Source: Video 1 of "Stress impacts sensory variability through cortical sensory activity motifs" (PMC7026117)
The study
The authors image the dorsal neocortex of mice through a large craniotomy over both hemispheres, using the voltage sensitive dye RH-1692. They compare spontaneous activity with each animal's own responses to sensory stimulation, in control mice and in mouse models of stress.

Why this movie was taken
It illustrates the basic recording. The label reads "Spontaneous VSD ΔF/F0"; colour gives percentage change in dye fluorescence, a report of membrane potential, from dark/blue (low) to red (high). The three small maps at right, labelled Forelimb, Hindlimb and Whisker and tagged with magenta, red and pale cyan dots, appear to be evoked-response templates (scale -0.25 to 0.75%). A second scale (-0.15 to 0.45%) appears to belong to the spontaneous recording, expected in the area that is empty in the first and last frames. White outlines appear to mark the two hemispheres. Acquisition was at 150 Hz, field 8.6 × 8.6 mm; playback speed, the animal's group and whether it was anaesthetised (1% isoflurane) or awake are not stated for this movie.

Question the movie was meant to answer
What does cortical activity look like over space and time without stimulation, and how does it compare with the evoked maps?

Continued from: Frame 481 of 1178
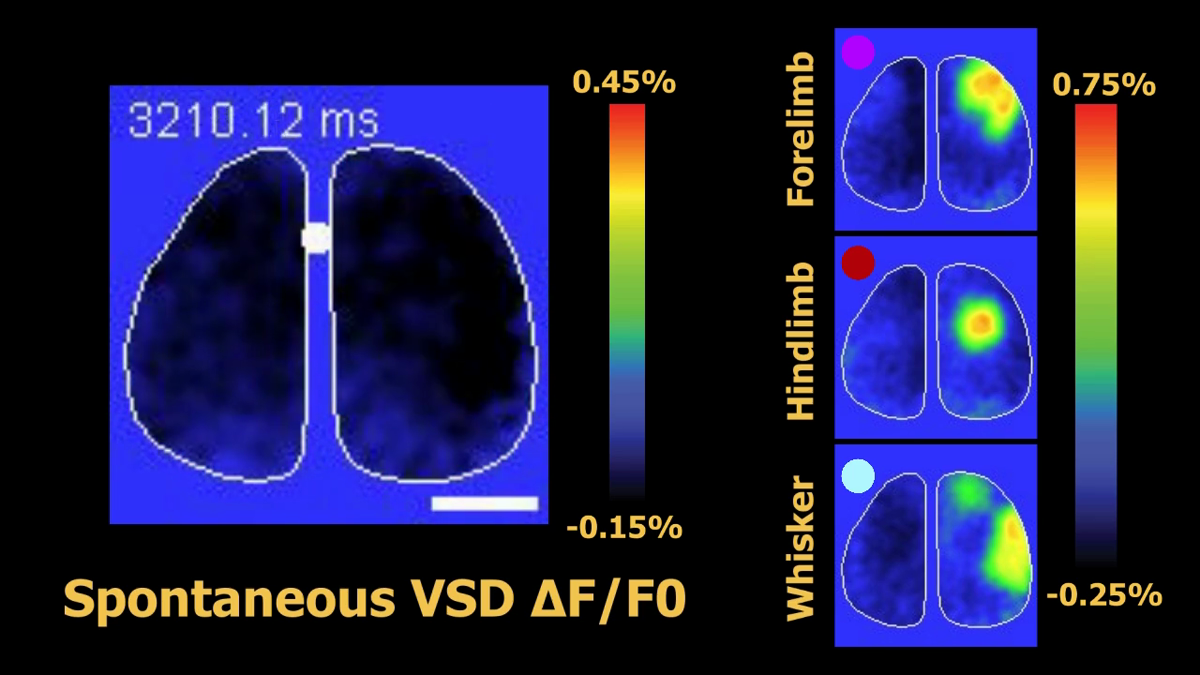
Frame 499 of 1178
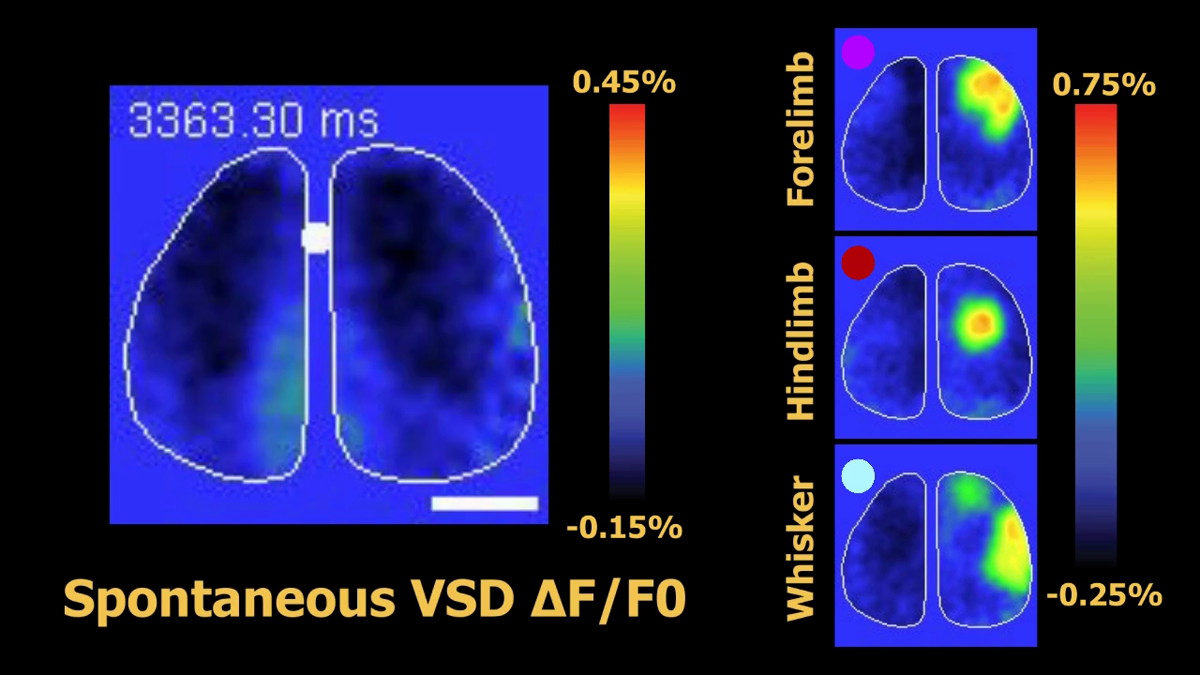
The cortex starts to leave its deep trough through posterior midline cortex, probably retrosplenial, while most sensory and frontal cortex stays below baseline. The strip opposite the template hemisphere begins rising by about 3243 ms, just as the template hemisphere's central and lateral cortex sinks to the bottom of the scale. It reaches roughly 0.1% by 3310 ms, peaks near 3343 ms and is slightly weaker at 3363 ms, with a smaller partner across the midline.

This is the third onset with a retrosplenial rise stronger on that side, which supports a recurring route after its absence at 2644 ms. Callosal input could explain the weaker partner, though unequal thalamic or hippocampal-system drive, or unequal staining, is equally possible. So far activity has not reached frontal cortex, and no template is matched.

The surrounding trough grows shallower, and the template side's lateral margin climbs from the bottom of the scale to above baseline within about 70 ms. Both follow the half-second rhythm's low near 3240 ms, so the recovery need not mean that adaptation is wearing off; the retrosplenial rise, which the rhythm does not produce, is the clear neuronal event.

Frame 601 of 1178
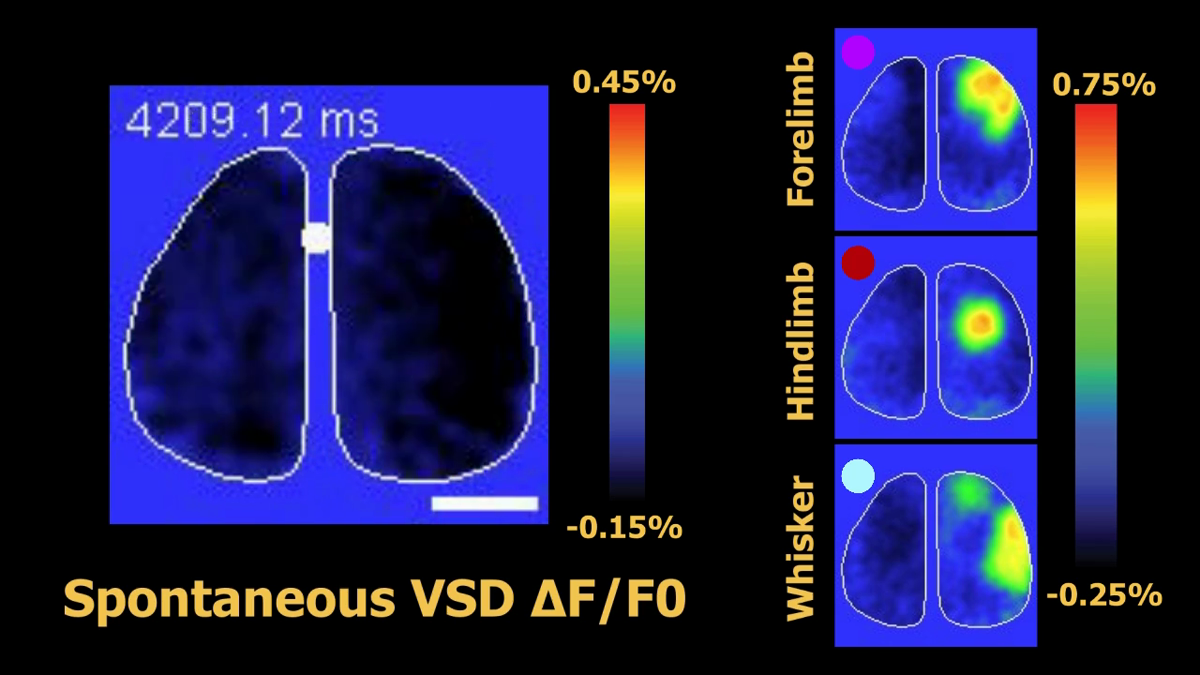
Barrel cortex now produces the clearest whisker-like event so far, then the whole network depolarizes and shuts down. A focus appears in posterolateral barrel cortex of the template hemisphere at about 3443 ms as the retrosplenial rise fades, and by 3510 ms it is compact and near 0.25%. A weaker frontomedial patch and a lateral counterpart across the midline follow by about 3496 ms. Because the focus sits inside the margin and recruits both partners, neuronal activity with barrel-to-motor and callosal spread is more likely than edge movement. The frontomedial patch again lies behind its template position, so the match is close but not exact.

The barrel and frontal patches merge by 3563 ms, and by 3643 ms recurrent excitation probably carries depolarization across both hemispheres. The leading barrel territory is by then fading, and by 3743 ms the lateral cortex on the template side is off the bottom of the scale, with a milder fall opposite, while central and frontal remnants persist. Local inhibition or adaptation could silence the area that led, but the margin's half-second rhythm predicts a low at this moment, so the two cannot be separated.

The trough is bilateral by 3929 ms. The lateral margin rises by 4076 ms without a frontomedial partner and drops off the scale by 4209 ms, on the same rhythm.

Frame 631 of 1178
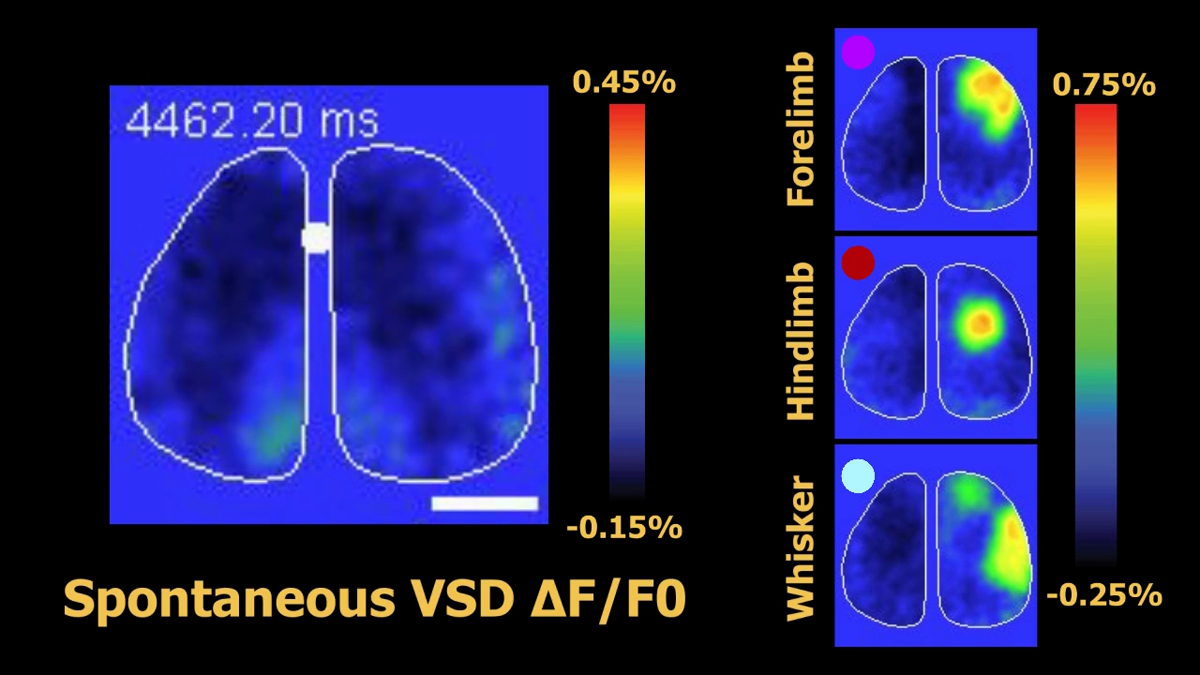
The cortex leaves its trough through posterior midline cortex again, probably retrosplenial, for the fourth time with the stronger side opposite the template hemisphere. Both hemispheres stay deeply low through 4242 ms, then become shallower by 4296 ms. This recovery is greatest laterally and follows the margin rhythm's expected low, so breathing-linked movement or blood-volume change probably contributes more than fading adaptation. Medial cortex opposite the templates remains among the lowest areas through 4409 ms, yet by 4462 ms its posterior end holds a focus near 0.1%, with a weaker partner across the midline. A rise within about 53 ms from such a low level suggests newly arriving synaptic drive rather than gradual recovery; callosal or shared subcortical input could supply the partner.

Frontal and central sensory cortex remain below baseline, so no template is matched. The template side's lateral margin goes from below the scale at 4242 ms to patchy positive signal at 4462 ms, without a frontomedial partner, in step with its half-second cycle.

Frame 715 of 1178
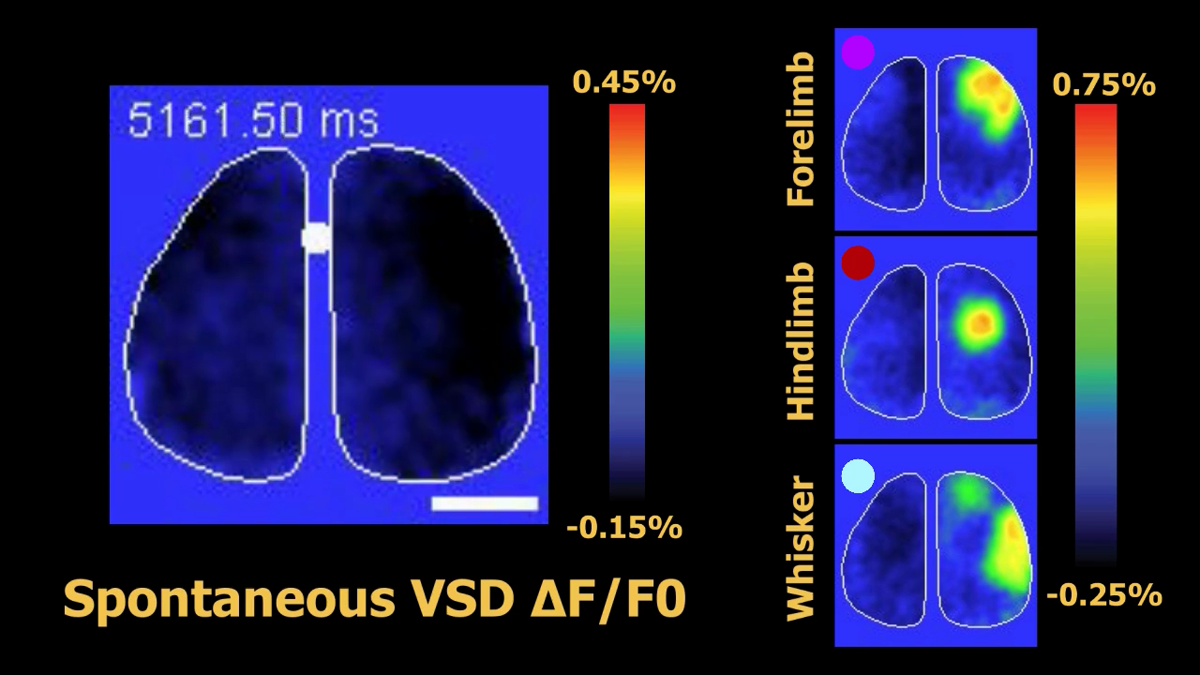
The posterior midline onset grows into a global wave, and a hindlimb-like focus emerges as that wave retreats. By 4575 ms, depolarization forms near-mirror strips from retrosplenial and probably adjacent medial visual cortex forward into cingulate cortex, while lateral cortex stays low. By 4695 ms it fills most of both hemispheres and exceeds 0.3% near the midline opposite the templates, rivalling the earlier strongest wave. This is the clearest medial-to-lateral sequence so far, consistent with corticocortical spread, though staggered thalamic drive could also produce it.

The maximum shifts into central somatosensory cortex by 4808 ms as posterior midline cortex fades. The hindlimb tag, on from 4762 ms, covers both this broad peak and its retreat. At 4928 ms the template hemisphere's focus overlaps hindlimb territory well, but it is broader than the evoked patch and has a weaker counterpart opposite. Late-recruited sensory cortex probably outlasts medial cortex that adapted first.

The wave collapses by 5042 ms, and both hemispheres are deeply low by 5162 ms. Adaptation and lost drive can explain the fall, but the extra lateral drop, off scale on the template side and milder opposite, arrives when the half-second margin rhythm is due to be low.

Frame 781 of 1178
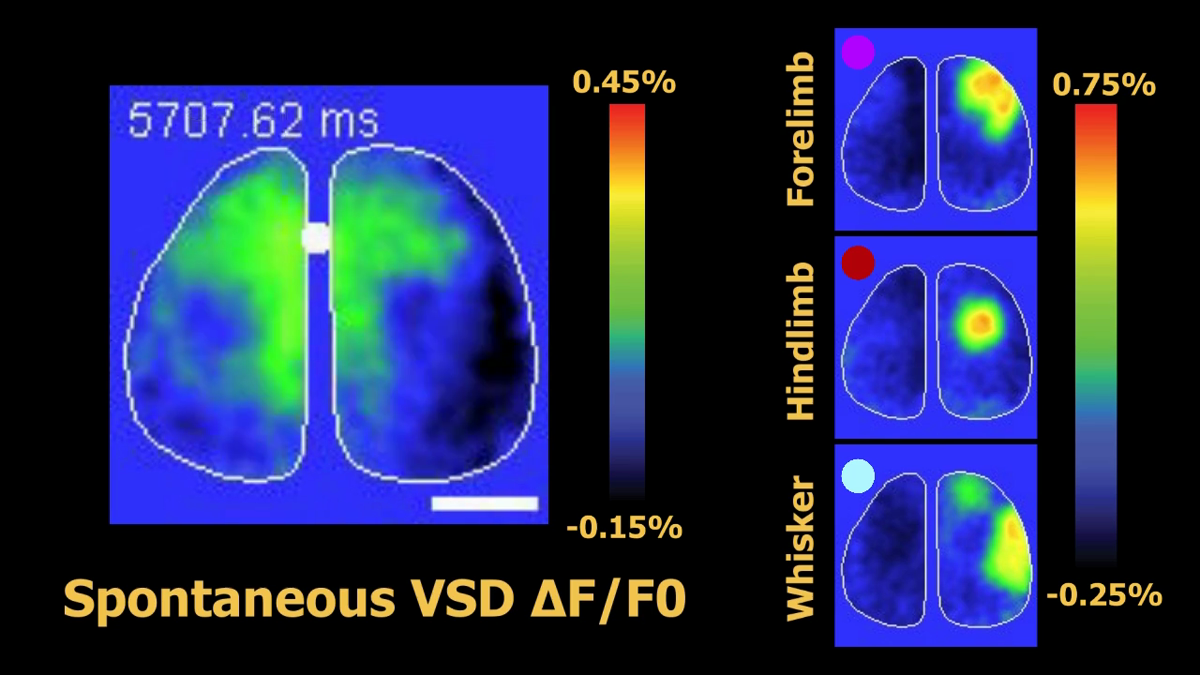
The cortex stays in its trough for about 400 ms, then leaves it from the front. Medial and central cortex deepens on both sides between 5341 and 5528 ms, well after the last wave ended and out of step with the lateral margin rhythm. Adaptation alone should be wearing off by then, so continued loss of thalamic and recurrent drive is more likely.

By 5574 ms near-mirror anterolateral frontal foci are visible, clearer by 5608 ms, probably in motor or forelimb cortex, while midline cortex remains near the bottom of the scale. Within the next 100 ms, depolarization of roughly 0.2% covers frontal cortex and both midline strips back to retrosplenial cortex. This front-first order contrasts with the retrosplenial-led waves, so the network has more than one entry route; in other work on mouse slow-wave sleep, waves likewise run either from posteromedial or from anterolateral cortex (PMC7096182). Frontal-to-cingulate-to-retrosplenial axons could carry it, though staggered thalamic input remains possible.

Central-lateral sensory cortex lags on both sides, as at 2731 ms, so no template is matched. The template side's lateral cortex, high alone at 5441 ms and off the scale near 5680 ms, again keeps its half-second cycle.

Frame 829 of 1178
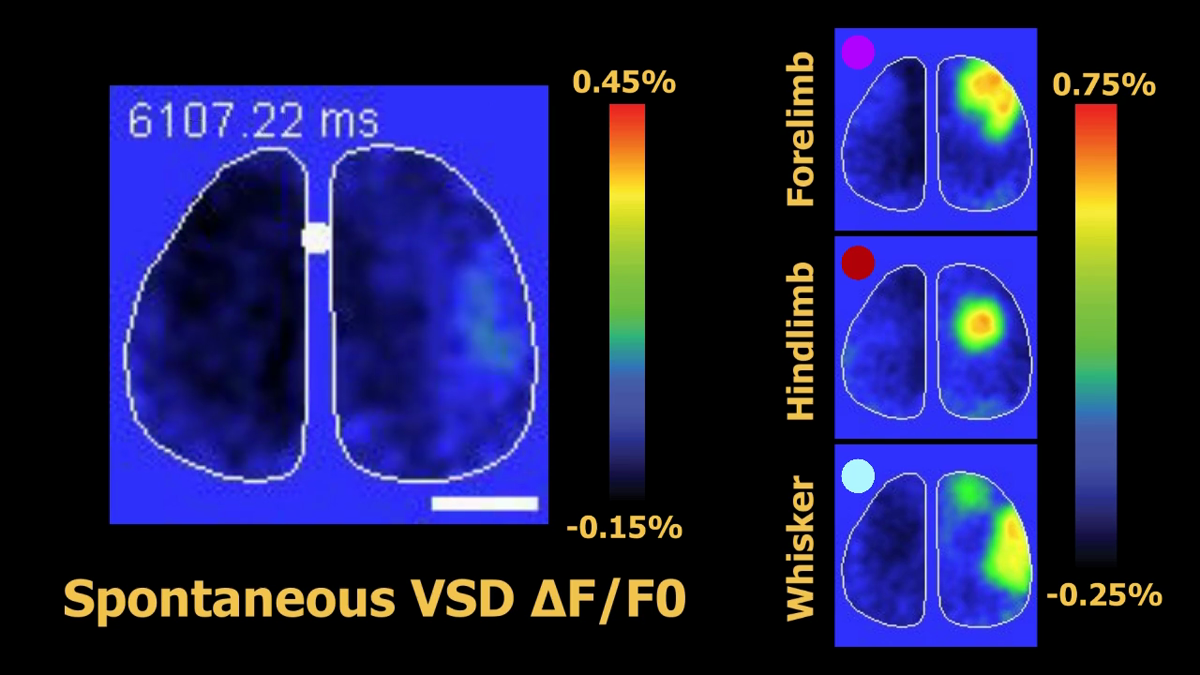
The frontal onset becomes a global wave, and its last survivor is probable barrel cortex. By 5774 ms, depolarization has filled the lagging sensory gaps across most of both hemispheres, probably through recurrent excitation with corticocortical or thalamic drive; the template side's lateral cortex trails, as the margin rhythm's low near 5680 ms would predict. The maximum moves there by 5907 ms, nearing 0.3%. By about 5994 ms the opposite hemisphere and midline have shut down together, leaving a whisker-shaped strip and a weaker frontal extension, tagged from 5941 to 6047 ms.

At 3510 ms barrel cortex led a wave; here it was recruited late and outlasts areas that probably adapted earlier, so similar shapes can arise at onset or decay. The strip also coincides with the rhythm's high phase. Its signal of more than 0.2% inside the margin, and its continuity with the wave, exceed the usual quiet-phase swing, so neuronal activity probably dominates while movement or blood volume prolongs and exaggerates it. The frontal extension fades first, and by 6107 ms only a faint lateral remnant remains in a deep bilateral trough, lowest opposite the templates.

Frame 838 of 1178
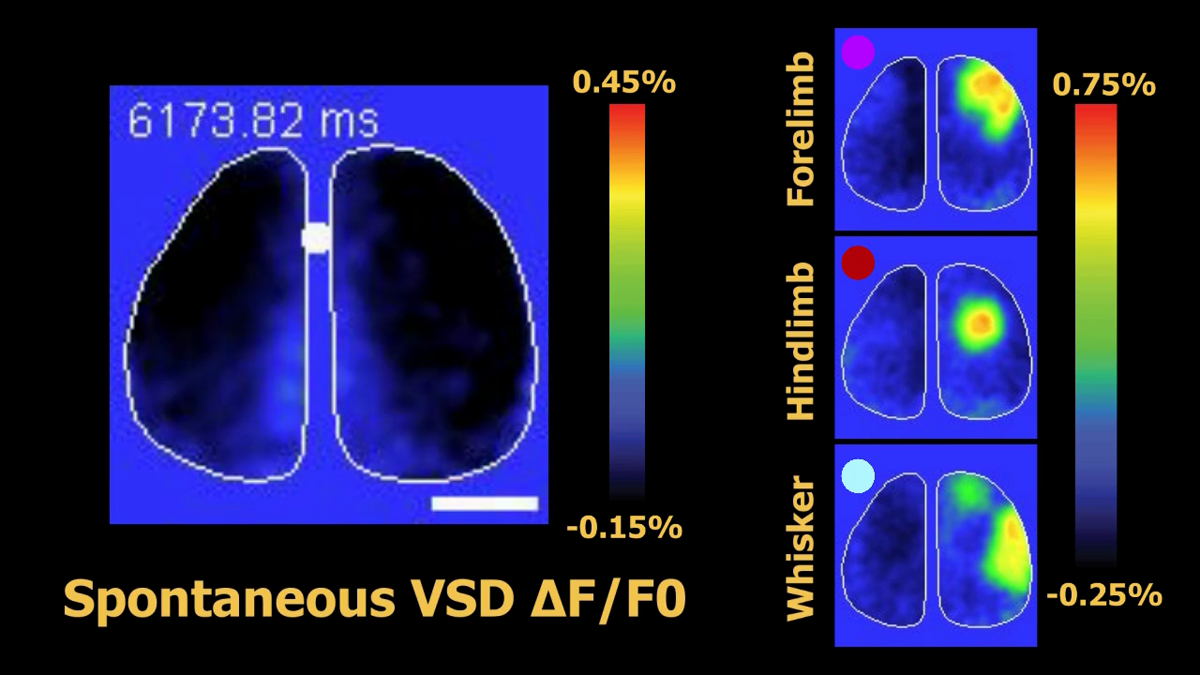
Posterior midline cortex, probably retrosplenial, starts to rise again while the rest of the cortex is still sinking. The whisker-like remnant is nearly gone by 6127 ms, and anterolateral cortex in both hemispheres reaches the bottom of the scale by 6160 ms. This two-sided lateral fall matches the pattern and timing of earlier lows in the half-second rhythm, so breathing-linked movement or blood-volume change probably contributes, added to lost synaptic drive after the wave.

Retrosplenial signal is faintly visible by 6140 ms, present on both sides by 6160 ms, and slightly above zero opposite the templates by 6174 ms. Because it rises while the rhythm is at its low, it is probably neuronal. This is the fifth such rise with that side stronger. At this faint stage the template side is not clearly later, so shared thalamic or hippocampal-system drive and callosal relay cannot be told apart. Medial cortex shut down before barrel cortex, so it may have recovered excitability sooner. Frontal and sensory areas have not joined, and no template is matched.

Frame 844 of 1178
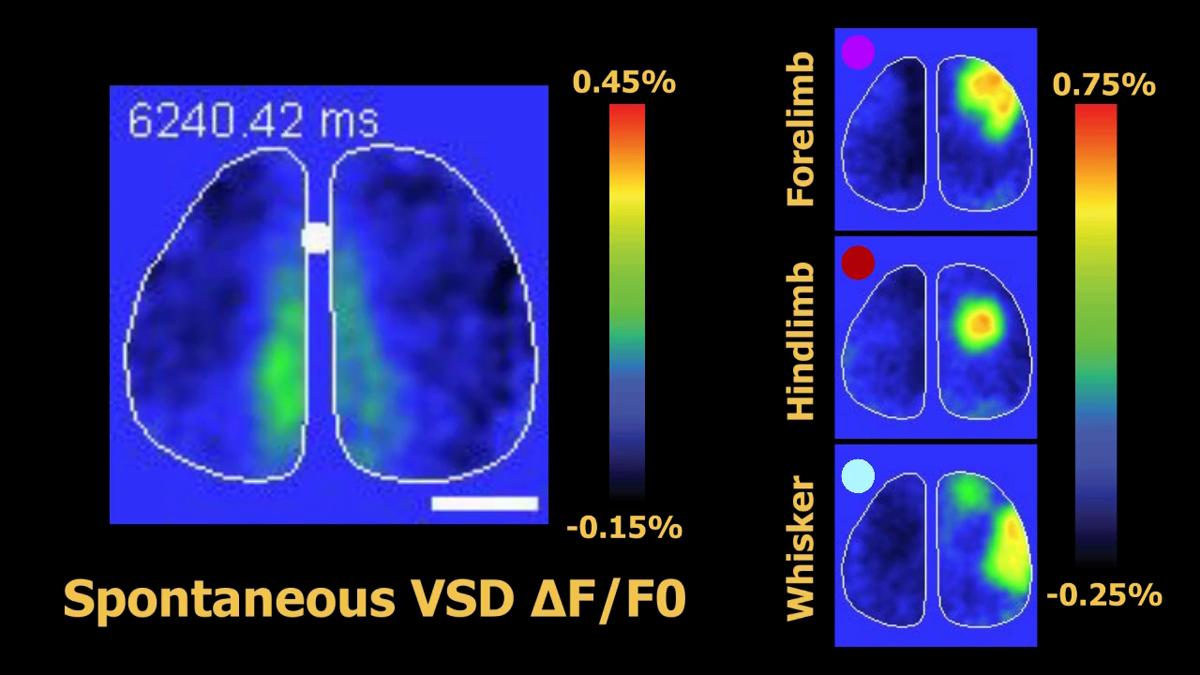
Probable retrosplenial cortex is developing into a two-sided midline depolarization while the rest of the cortex climbs out of its trough. Opposite the templates, the focus grows steadily from near zero at 6174 ms to roughly 0.15% at 6240 ms and extends forward almost to probable bregma, presumably into posterior cingulate cortex. The template-side strip reaches a comparable early level only around 6227 ms and stays weaker, fanning posterolaterally toward probable medial visual cortex. A lag of about 30 ms fits callosal relay, although weaker shared input would also produce a late, small rise.

Lateral and frontal cortex rises too, from near the bottom of the scale to slightly below zero, mostly after 6207 ms. This broad recovery follows the margin rhythm's low near 6185 ms, as after its earlier lows, so it is weak evidence for returning synaptic drive or fading adaptation. The template side's lateral margin lags. Sensory areas remain below baseline, so no template is matched.

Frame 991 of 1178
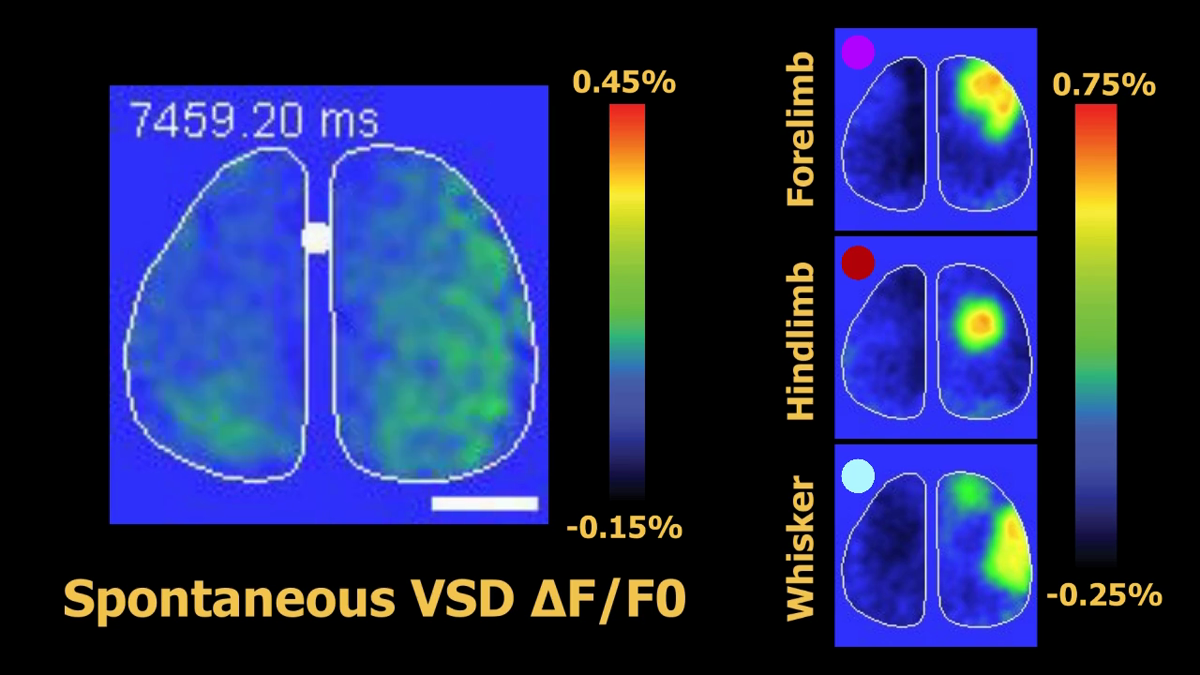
The midline depolarization becomes a bilateral central wave, and after a trough and some brief local frontal and posterior events a larger, front-led wave follows. Between 6260 and 6340 ms the retrosplenial strips spread outward and near-mirror maxima of roughly 0.2% form in central parietal and somatosensory cortex, stronger opposite the templates. The hindlimb tag, from 6394 to 6487 ms, marks its retreat; at 6440 ms retrosplenial cortex is near baseline and the template side's focus has a broader, at least equal counterpart opposite. This order fits midline-to-sensory spread, though later thalamic input is possible.

By 6640 ms both hemispheres are low, deepest laterally at the expected low of the half-second rhythm. A faint retrosplenial rise at 6707 ms fades. Anterolateral cortex rises on both sides at 6773–6840 ms, frontal midline cortex at 6973 ms and forelimb territory at 7106 ms, without spreading widely, perhaps failed onsets.

Frontal midline cortex leads again from 7173 ms. By 7259 ms it reaches roughly 0.25%, with mirror-image central-lateral gaps that fill by 7306 ms as nearly all cortex depolarizes; these areas are therefore late. By 7393 ms frontal cortex has faded while posterior cortex stays high, and weak lateral and posterior activity remains at 7459 ms, so this wave retreats toward the back.

